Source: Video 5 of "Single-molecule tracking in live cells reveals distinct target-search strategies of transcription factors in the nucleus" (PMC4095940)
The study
The authors tag nuclear proteins with the photoconvertible fluorescent protein Dendra2, convert only a few molecules at a time with weak 405 nm pulses, and follow single molecules under continuous 561 nm excitation to learn how each protein moves through the nucleus.

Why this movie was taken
It is an example recording of one molecule of P-TEFb, a transcription elongation factor, labelled through Dendra2 fused to its Cyclin T1 subunit, in the nucleoplasm of a living U2OS (human osteosarcoma) cell. Left: raw camera image in grey; bright pixels can be the converted Dendra2 signal or noise, and a fast molecule can look blurred. Right: the track reconstructed by the localization and tracking software, drawn as a green line on black. The view is a 2D projection of 3D movement, with a focal depth of about 0.5-1 µm. Exposure 10 ms plus 0.5 ms dead time per frame; the printed clock runs from 0 to 493.5 ms. Scale bar 1 µm. The frames do not name the protein; the identification comes from the caption and file number.

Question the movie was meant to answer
Can a single P-TEFb molecule be followed from frame to frame, and how does it move over the recording?

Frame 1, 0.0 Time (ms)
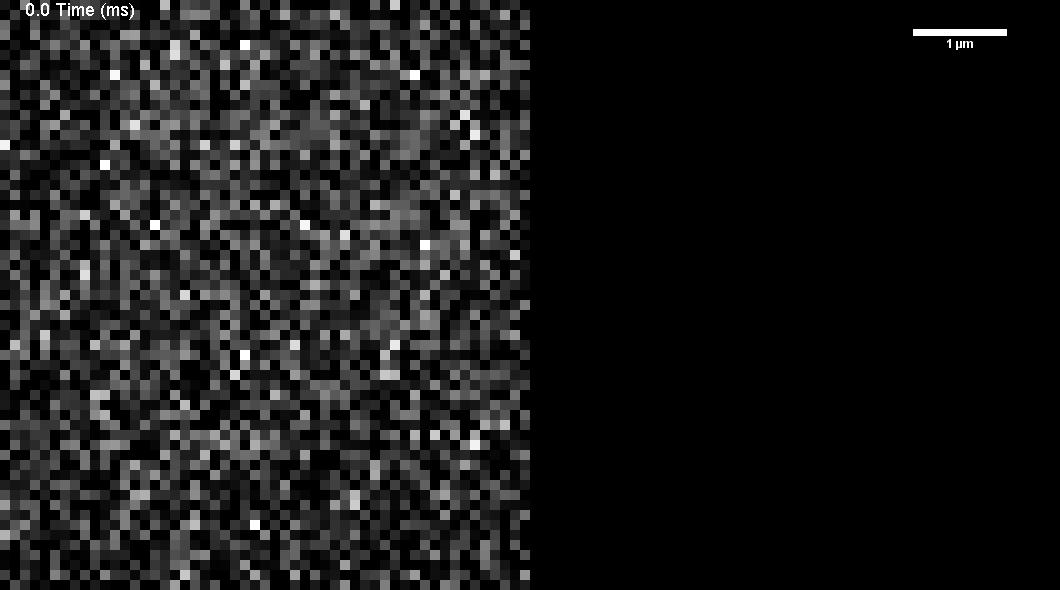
P-TEFb is the kinase that frees paused RNA polymerase II. From other work, its CDK9 subunit, paired with Cyclin T1, phosphorylates the polymerase tail and the pausing factors DSIF and NELF so that elongation can begin. Much cellular P-TEFb is held inactive by the 7SK RNA-HEXIM1 complex, while partners such as BRD4 bring active P-TEFb to genes. To reach its targets, the complex has to travel through a nucleoplasm crowded with chromatin, RNA and binding partners. Its path should therefore reflect both diffusion and transient binding: long steps between frames when it is free, near-stationary stretches when it is bound, and perhaps repeated returns to one region if local structure or interactions hold it there. Dendra2 on Cyclin T1 reports where one such molecule is every 10.5 ms, but not whether its kinase is active.

At time zero, no P-TEFb molecule can be identified in this patch of nucleoplasm, about 5.6 µm wide. The bright pixels are isolated and scattered, without the compact multi-pixel spot expected of a single emitter, and no track has been drawn. Unconverted P-TEFb is probably present but dark under 561 nm light; a converted molecule could also be out of focus or smeared by fast motion.

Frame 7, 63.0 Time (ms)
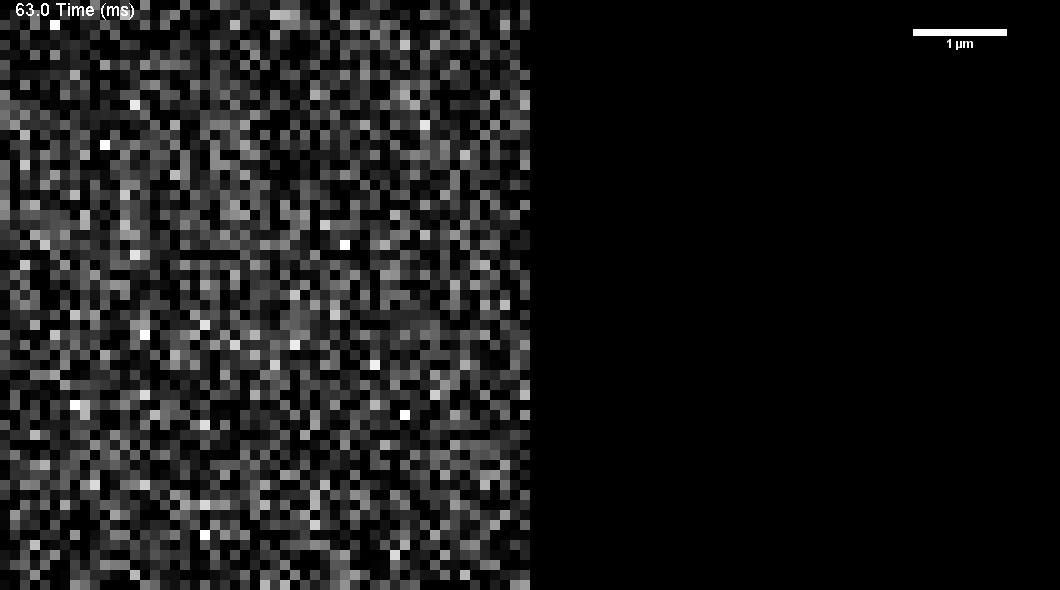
P-TEFb still cannot be followed here: over these 63 ms no converted molecule appears in the focal slice for long enough to be recognised, and no track has begun. Small bright clusters come and go within single exposures, with none persisting in place or linking into a convincing path, so they cannot be told from camera noise.

The absence is still informative. A bright, converted molecule held on chromatin within the focal slice should have lit the same few pixels in successive exposures, so there is no sign of one here. This says nothing about unconverted P-TEFb, which may be bound or moving unseen. A freely diffusing converted molecule is harder to exclude: at a few µm²/s, typical of nuclear complexes in other work, it would shift roughly 0.3 µm per exposure, spreading its light, and could leave the thin slice within tens of milliseconds. The simplest explanation is that the sparse, random photoconversion has not yet produced a trackable molecule in this patch.

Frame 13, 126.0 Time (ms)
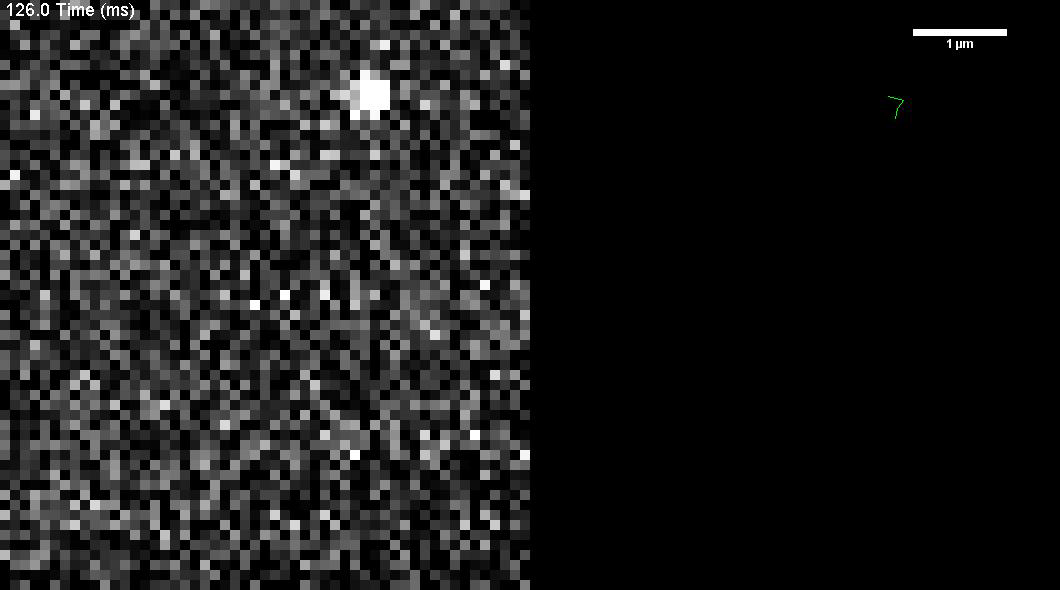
A single P-TEFb molecule has become visible and is taking short steps through the nucleoplasm. It goes from undetectable at 94.5 ms to a bright, compact spot at 105 ms, probably because its Dendra2 was just photoconverted, though entry into the focal slice or recovery from a dark state would look the same. It then shifts by only about 0.1 µm per frame up to 126 ms. The track adds a turn of about 0.17 µm, but seems to run one frame ahead of the camera image, so that step is not yet confirmed.

These steps are shorter than expected for free diffusion at a few µm²/s, and the compact spot also argues against fast motion during the exposure. Crowding or brief binding could slow the complex, but a few projected steps cannot separate these from chance.

Another converted molecule probably passed through near the opposite edge, untracked. It was bright at 84 ms, and at 94.5 ms a weaker, blurred signal lay about 0.8 µm further in, gone by 105 ms. If both signals are one molecule, it was moving fast, unlike the tracked one, and then left focus or went dark.

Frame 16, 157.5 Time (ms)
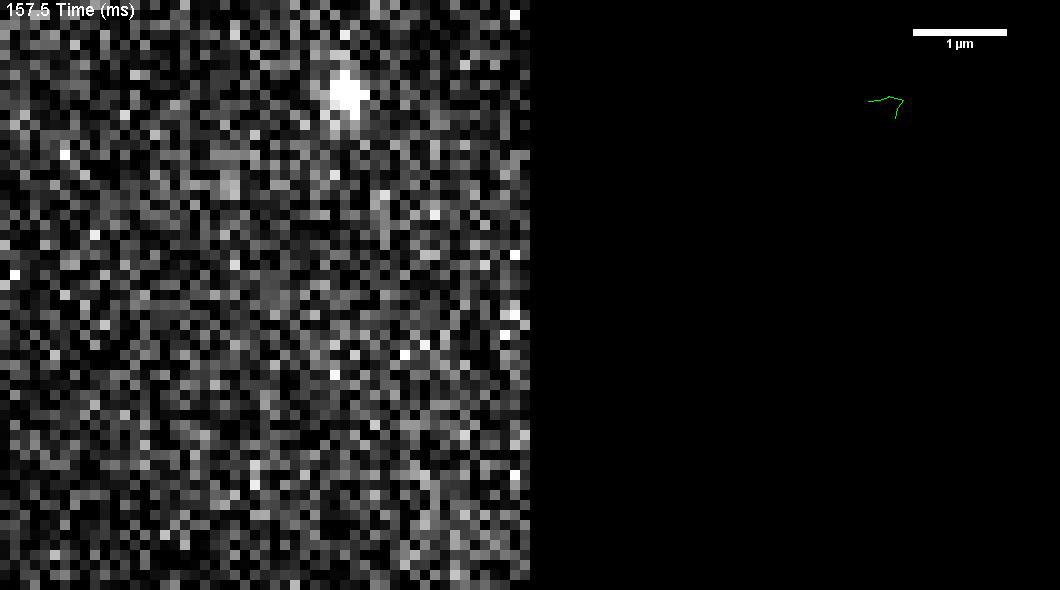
The P-TEFb molecule stays mobile, covering about 0.25-0.35 µm sideways through the nucleoplasm in 31.5 ms while remaining bright and within the focal slice. The camera spot confirms the turn left open earlier: its largest shift, about 0.17 µm, comes by 136.5 ms. Smaller shifts of roughly 0.1 µm or less follow, and the reconstructed track still leads the camera by one exposure.

This displacement argues against stable binding to chromatin throughout: in the study's recording of chromatin-bound H2B, a molecule appears to shift only about 0.1 µm over the same time, much of it localization error. Yet it corresponds to well under 1 µm²/s, slow for free diffusion. Crowding, association with a larger partner such as 7SK-HEXIM1, or brief binding between steps could each account for this, as could chance or unseen axial movement. The spot's changing elongation may be motion during exposure, but could be noise.

The steps continue broadly one way, but three are too few to suggest directed transport; a random walk does this often. The molecule has not yet returned to earlier positions.

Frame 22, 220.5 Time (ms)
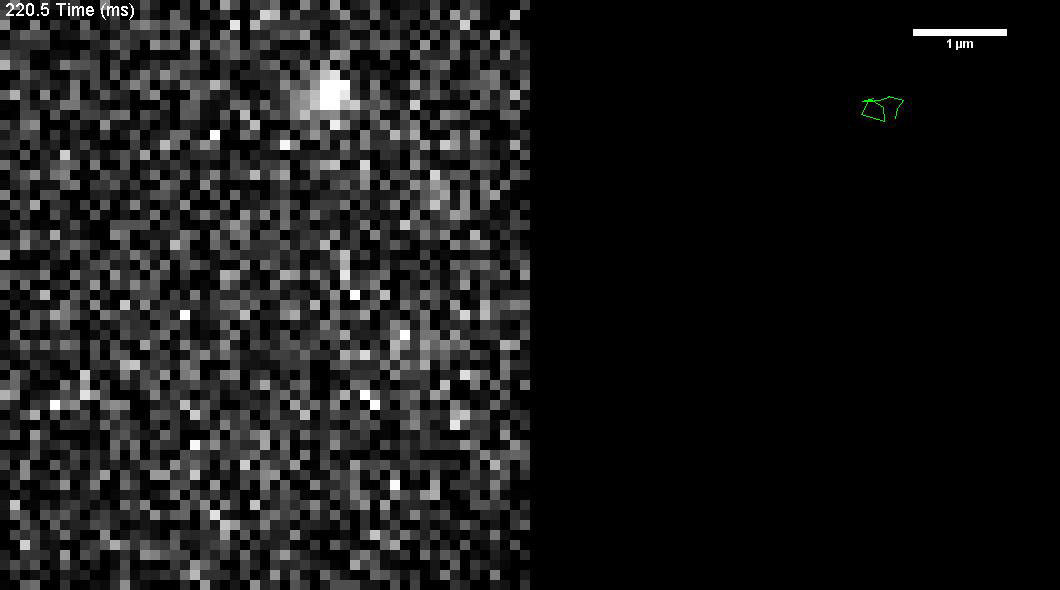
The P-TEFb molecule is turning back and re-exploring ground it has just covered, instead of continuing outward. After moving further from its starting side until 178.5 ms, it makes its longest step so far, about 0.25 µm by 189 ms, to within roughly 0.15 µm of where it first appeared. It then reverses in steps of about 0.15 µm or less, and by 220.5 ms is close to its 168 ms position. It is too mobile for stable binding: the study's chromatin-bound H2B molecule typically spans only about 0.2 µm in 150 ms.

Repeated reversal is what obstacles or weak, repeated interactions would produce, and it would let P-TEFb sample nearby partners more than once. However, the steps imply roughly 0.4-0.5 µm²/s, and a free random walk at that rate would spread about 0.45 µm in 115 ms, close to the observed 0.45 by 0.26 µm region. Confinement is therefore only a possibility.

Meanwhile a second, much fainter and broader signal has built up about 2.7 µm away. It was absent through 63 ms and is clear only when the exposures since 105 ms are averaged. A converted P-TEFb molecule held in place out of focus would look like this, but so would unrelated background fluorescence.

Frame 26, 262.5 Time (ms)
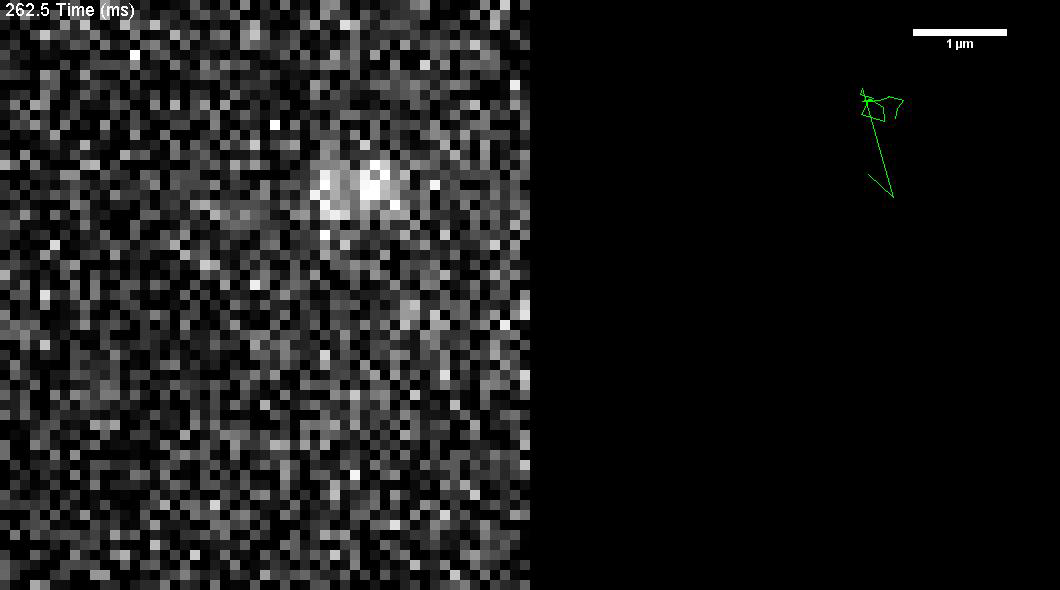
The P-TEFb molecule appears to leave the small region it had been re-exploring and switch to much faster motion. It stays there through 252 ms, about 150 ms in all, but its compact signal roughly doubles in width from 241.5 ms, and by 252 ms looks dim because about the same light is spread wider, with a faint extension toward where it goes next. By 262.5 ms the camera shows it roughly 1.2 µm away. The broad, two-lobed signal there probably reflects motion during the exposure, though defocus or a second molecule could contribute.

At the earlier 0.4-0.5 µm²/s, a typical step is about 0.13 µm, so chance cannot plausibly explain this jump; even at 5 µm²/s it would be rare, and in the study's recording of free Dendra2, a much smaller protein, no step reaches 0.9 µm. If this is one molecule, release from weak interactions or a local obstacle strengthens the case for temporary retention. The tracker could instead have linked a different molecule converted nearby, although the spreading before the jump favours continuity and suggests that mobility rose first. The track's next 0.35 µm turn awaits camera confirmation.

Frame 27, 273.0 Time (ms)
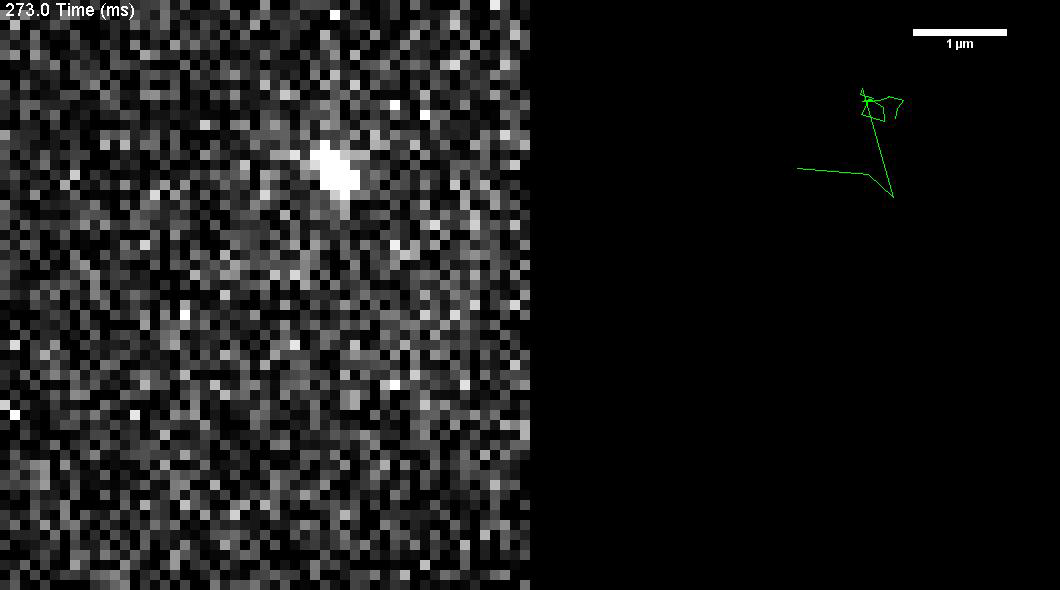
The P-TEFb molecule is still moving freely after leaving the region it had been re-exploring, although this step is much shorter than the jump. The camera confirms the 0.35 µm turn: the spot now lies about 0.8 µm from that region. A step this size is longer than any before the jump, and is ordinary for diffusion at about 3 µm²/s, though one step cannot define a rate.

The broad, two-lobed signal has condensed into one bright spot overlapping its former left lobe. That fits a single molecule sweeping about 0.5 µm during the last exposure, then slowing or coming into better focus. The spot's elongation runs roughly along the step, as motion blur would. A second molecule that has since gone dark or left focus is not excluded, and neither is a mistaken link at the jump.

One compact image is not evidence of binding; the track's next step, about 0.75 µm and not yet confirmed, would argue against it.

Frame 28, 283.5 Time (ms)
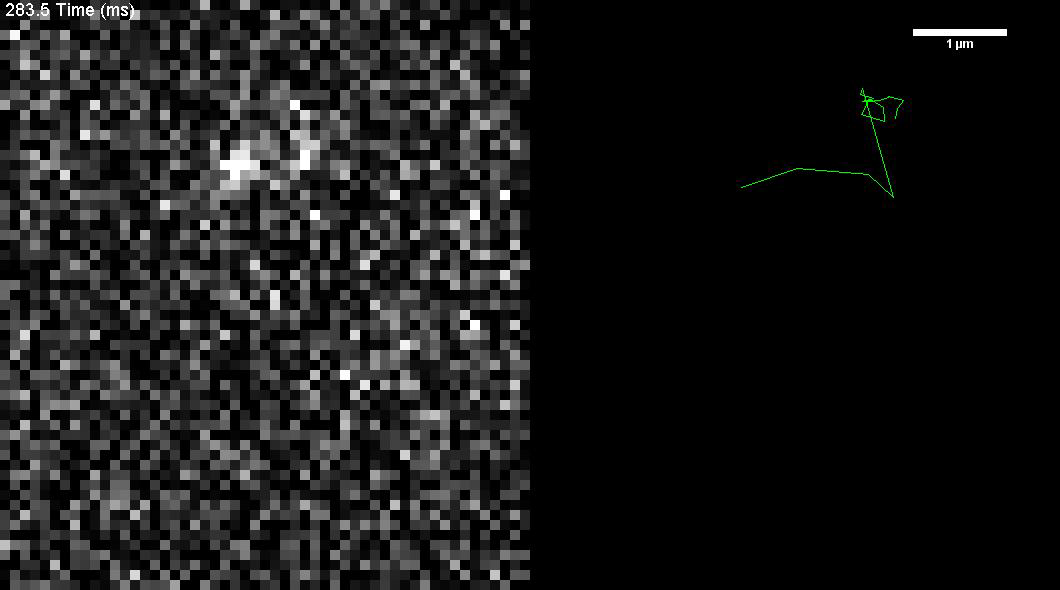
The P-TEFb molecule keeps moving fast, probably by diffusion largely free of binding, and is now about 1.1 µm from the region it had been re-exploring. The camera supports the pending step of about 0.75 µm in direction, but not as a precise distance: the signal is split into two lobes about 0.65 µm apart, and the tracked position falls between them, nearer the brighter one. A molecule sweeping through during the exposure and lingering at two points would produce this, since the weaker lobe lies toward its previous position, and the two lobes together carry about the light of one molecule. A mid-exposure exchange between two molecules, or axial movement plus noise, remains possible.

A step this long would be rare, about 1%, at the 3 µm²/s suggested by the last one; 5-10 µm²/s fits the two together better, still from very few steps. The contrast with the earlier 0.4-0.5 µm²/s favours two mobility states, if the link at the jump is correct. The next tracked step, about 0.6 µm and again outward, is unconfirmed, and so short an outward run does not imply directed transport.

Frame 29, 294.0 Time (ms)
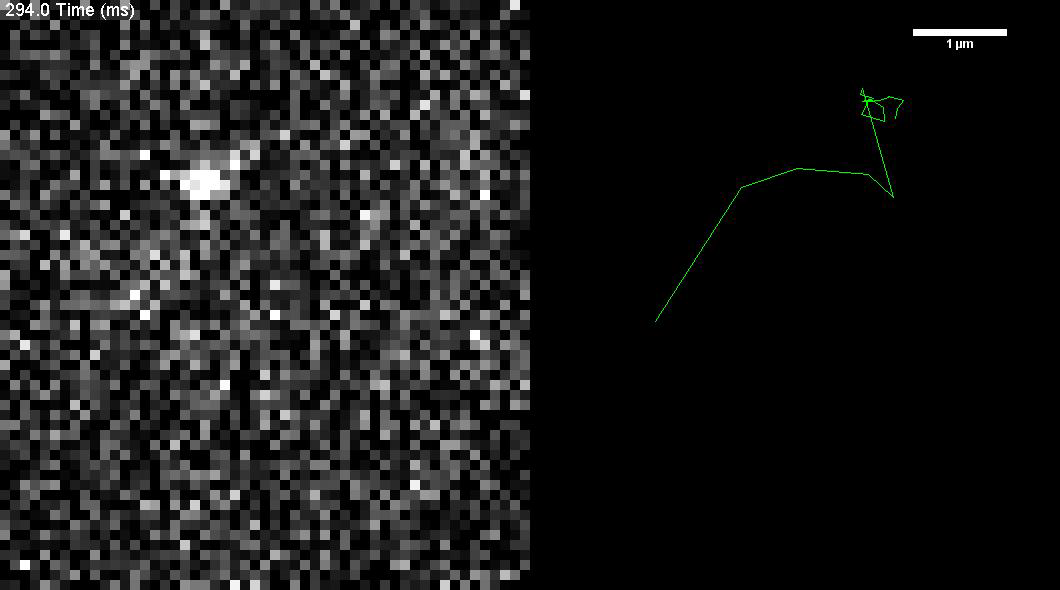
The P-TEFb molecule continues to move fast and is now about 1.7 µm from the region it had been re-exploring, with no return toward it. The camera confirms the pending step of about 0.6 µm from the tracked position, or about 0.4 µm from the brighter lobe. The two lobes have given way to one bright spot, its short tail pointing toward that former lobe, as motion during the exposure would produce.

Excluding the jump, the three confirmed fast steps average roughly 9 µm²/s, with wide uncertainty. That supports a mostly unbound state, more than tenfold faster than the earlier motion. The value is probably too high: the study's free Dendra2 example, a much smaller protein, averages only about 4 µm²/s, though one track is a loose yardstick.

The track now adds an unconfirmed step of about 1.7 µm, with a chance of about 0.1% even at 10 µm²/s. A faint cluster, absent one exposure earlier, already lies about 0.4 µm from its endpoint while the spot remains bright. It is probably real light, stronger than the noise in the early empty exposures. A late departure during this exposure could make it, but so could a second molecule, so a wrong link is a serious possibility.

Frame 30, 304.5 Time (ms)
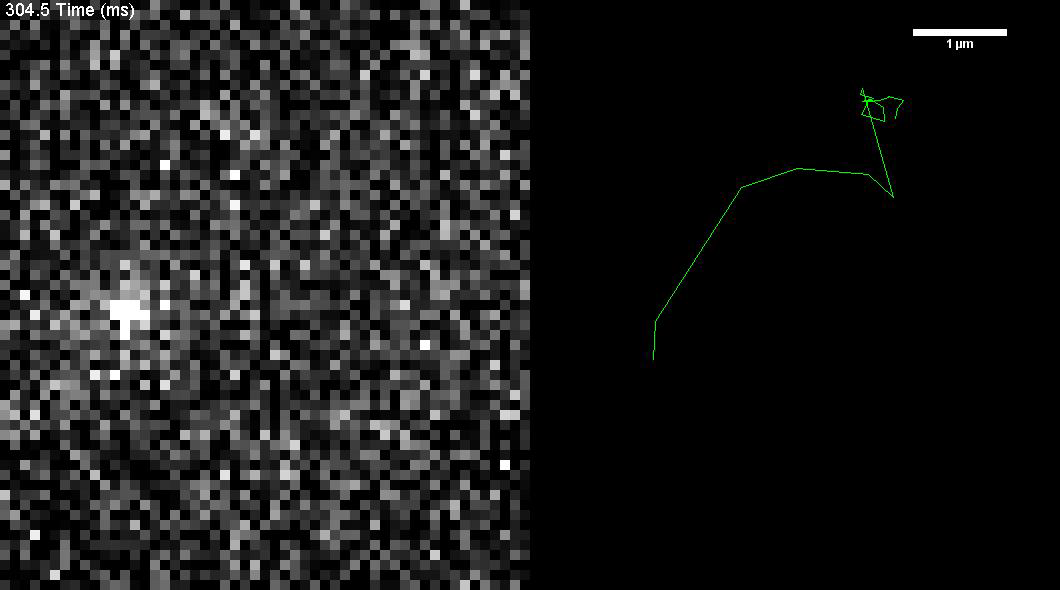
The P-TEFb molecule has either made an exceptionally long diffusive step or been replaced in the track by another molecule. A compact, similarly bright spot now lies about 1.6 µm from the last one, whose position has gone dark. That exchange fits one molecule relocating, and the step would take it just over 3 µm from the region it had been re-exploring.

The camera confirms signal at the track's endpoint, but not the link. At 10 µm²/s, a step this long has a chance of only about 0.2%, it is almost twice the longest step of the study's free Dendra2 molecule, and no trail joins the positions. The faint cluster seen here one exposure earlier makes a second molecule more likely: a late departure would have left even less time to cross.

The fast, mostly unbound state rests on the earlier steps, so this one should not raise its estimated rate. The next tracked step, about 0.4 µm and unconfirmed, is ordinary for fast diffusion.

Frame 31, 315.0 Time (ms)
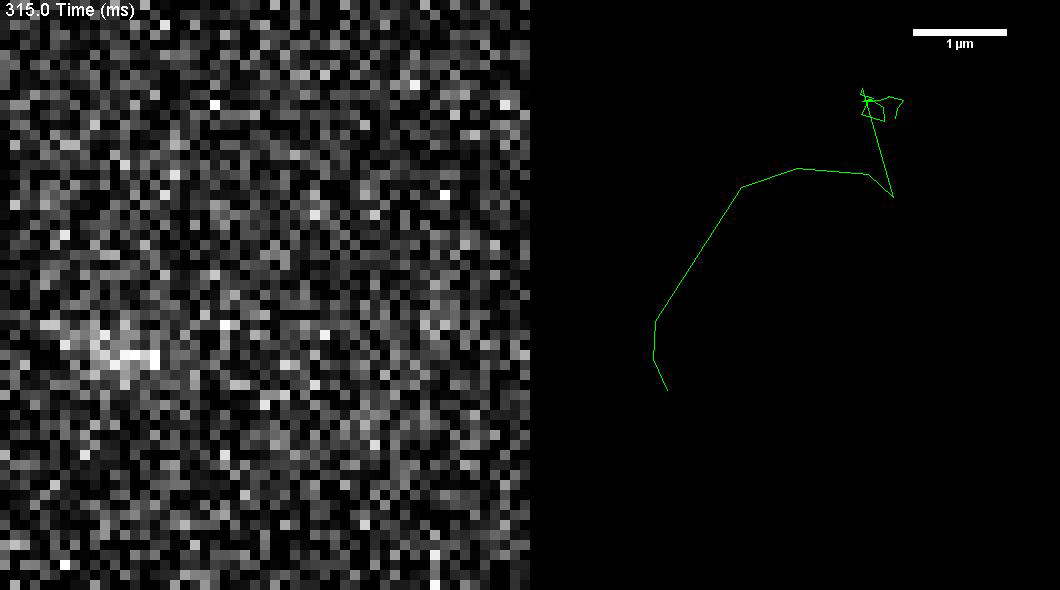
A P-TEFb molecule is still moving fast in its new area, so whichever molecule this is, it has not settled onto chromatin. The camera confirms the pending step of about 0.4 µm: the former spot has dimmed and signal now lies at the tracked position, about 3.6 µm from the region explored earlier. Alone, that step corresponds to about 4 µm²/s, ordinary for the fast, mostly unbound motion seen before the long step.

The signal has become dimmer and broader, with a bright streak about 0.5 µm long and a fainter haze to one side. Diffusion during the exposure would spread light this way, as would partial defocus. The streak lies across the net step, which fits a wandering path better than straight travel.

Signal in two successive exposures makes a real molecule here more likely, but does not settle the link across the 1.6 µm gap; similar mobility would be expected of any free P-TEFb. The track's next step, about 0.35 µm, is unconfirmed.

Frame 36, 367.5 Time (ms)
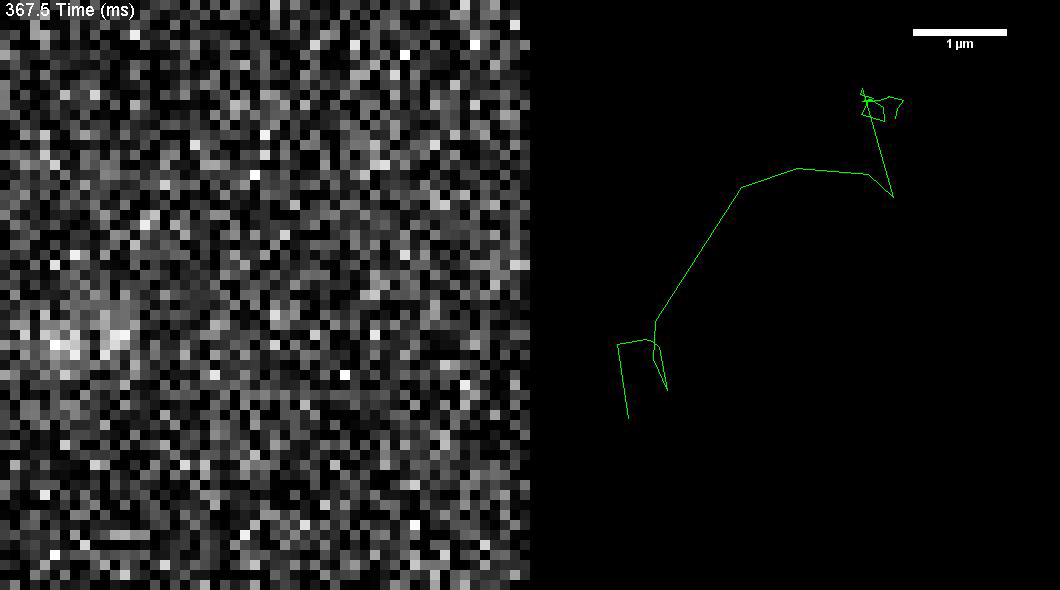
The tracked P-TEFb molecule shifts little for about 20 ms, then probably makes larger moves again, about 3.5 µm from the first region it explored. The pending 0.35 µm step is only weakly supported, because the 325.5 ms signal is dim and diffuse, as fast motion or defocus would make it. By 336 ms the signal is brighter again, back near its 315 ms position. Over the next two exposures its centre shifts only about 0.1-0.2 µm each time.

At 5 µm²/s, two consecutive steps that short have roughly a 1% chance or less, so a brief encounter is conceivable. However, the spot stays about one and a half times as wide as during the early slow phase and is no narrower than the study's freely moving Dendra2, so the molecule was probably still moving within each exposure or lay out of focus. Picking the quietest stretch also exaggerates the contrast, so binding is not established.

By 367.5 ms the signal has two lobes about 0.6 µm apart, one near the previous spot, and the track sits between them. A molecule lingering and then departing during the exposure would fit, and the lobes together carry about one molecule's light, though an exchange with a second is not excluded. The next tracked step, about 0.8 µm, is unconfirmed. Nothing here resolves the earlier 1.6 µm link.

